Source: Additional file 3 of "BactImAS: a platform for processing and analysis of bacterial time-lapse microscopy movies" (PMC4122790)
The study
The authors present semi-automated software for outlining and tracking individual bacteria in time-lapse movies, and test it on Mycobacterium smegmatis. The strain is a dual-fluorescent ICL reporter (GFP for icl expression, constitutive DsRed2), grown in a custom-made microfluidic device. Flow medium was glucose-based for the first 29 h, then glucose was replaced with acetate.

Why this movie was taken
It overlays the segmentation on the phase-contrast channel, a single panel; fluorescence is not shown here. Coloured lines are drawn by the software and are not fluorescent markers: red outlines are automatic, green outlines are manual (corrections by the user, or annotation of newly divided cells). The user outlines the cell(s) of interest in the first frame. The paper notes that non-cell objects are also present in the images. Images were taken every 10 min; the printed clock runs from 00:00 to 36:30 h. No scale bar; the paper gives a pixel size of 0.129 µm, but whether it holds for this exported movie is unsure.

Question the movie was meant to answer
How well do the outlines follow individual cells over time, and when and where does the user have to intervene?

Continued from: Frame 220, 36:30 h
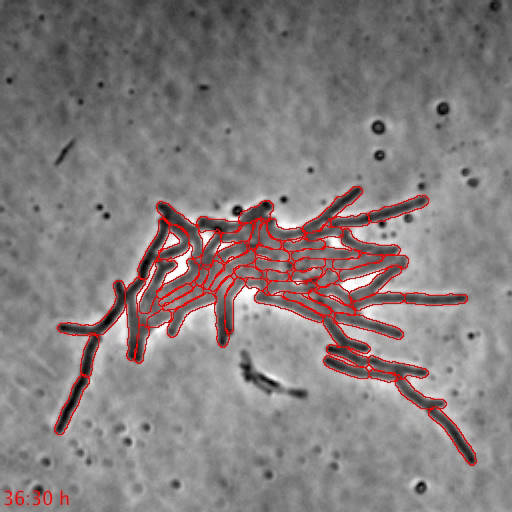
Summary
*M. smegmatis* grows by inserting envelope near its poles, then septating; attached daughters here make chains that buckle and slide past each other. The founder did not lengthen until about 02:20, then elongated at a rising rate, reaching about 5% per hour by 06:20, probably leaving lag. It was outlined as two daughters at 09:40, though septation may have been earlier. The lineage reached five cells by 18:20, nine by 22:50, seventeen by 26:20, about thirty by 29:50 and more than sixty by 36:30, with length doubling roughly every five to six hours on glucose. Outer tips advanced first while junctions held still. From about 14:30 inner poles also grew and turned sideways, so the chain became a fan of overlapping rods; clear V-snaps were not seen.

After the acetate switch near 29:00, most free cells kept growing and dividing to 36:30, doubling in about five to seven hours, so a long colony-wide arrest is unlikely. Outlined area doubled in about 6.7 h, against about 6.0 h before, at most a modest slowing. Phase contrast cannot show ICL, but GFP in the companion recording rises from about 29:20, so adaptation was rapid.

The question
The movie answers this partly. Outlines follow isolated, well-focused rods well, as at 18:20 and along the outer chains at 29:50 and 36:30. The user intervenes at the start (00:00), after focus loss (05:50), at divisions (09:40, 15:10, 20:10 and later), when a particle is captured (13:20), after a large shift (22:50), and increasingly where cells overlap (33:20, 34:00, 36:10). Hand-drawn outlines appear in about one frame in eight before 22:50 and in more than one in three afterwards. Some errors return within a frame, as at 13:30, or remain. Central cells shrink or merge, and debris and an adjoining clump enter contours. No independent ground truth is shown, and all-automatic outlines at 36:30 follow many corrections, so accuracy cannot be quantified.

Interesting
The uppermost end pair grew steadily until about 29:30, then stopped for over five hours while other cells grew. Its GFP stayed well under half that of other chain ends, yet its DsRed kept brightening, so it was probably alive and making protein. In the last hour or so its GFP rose and its tip crept forward. The arrest and weak induction are fairly certain; whether failed icl induction caused the arrest or followed from it is not. Repeat with a glucose-to-glucose control, and induce icl before the switch.

Inner poles at the 09:40 junction began to grow only about five hours after annotation. New poles lag in other work even when freed from a sister (PMC6978421), but the true septation time here is unknown. Label wall synthesis and septa in channels of different width.

The lower clump lengthened about 25% by about 11:00, then stopped through 36:30. Its DsRed still rose more than threefold between about 07:00 and 22:50 without growth, so it was probably metabolically active, and its GFP did not clearly respond to acetate. Growth arrest is clear; its cause is open. Viability and membrane-potential dyes, followed by fresh rich medium, could distinguish dormancy from damage.

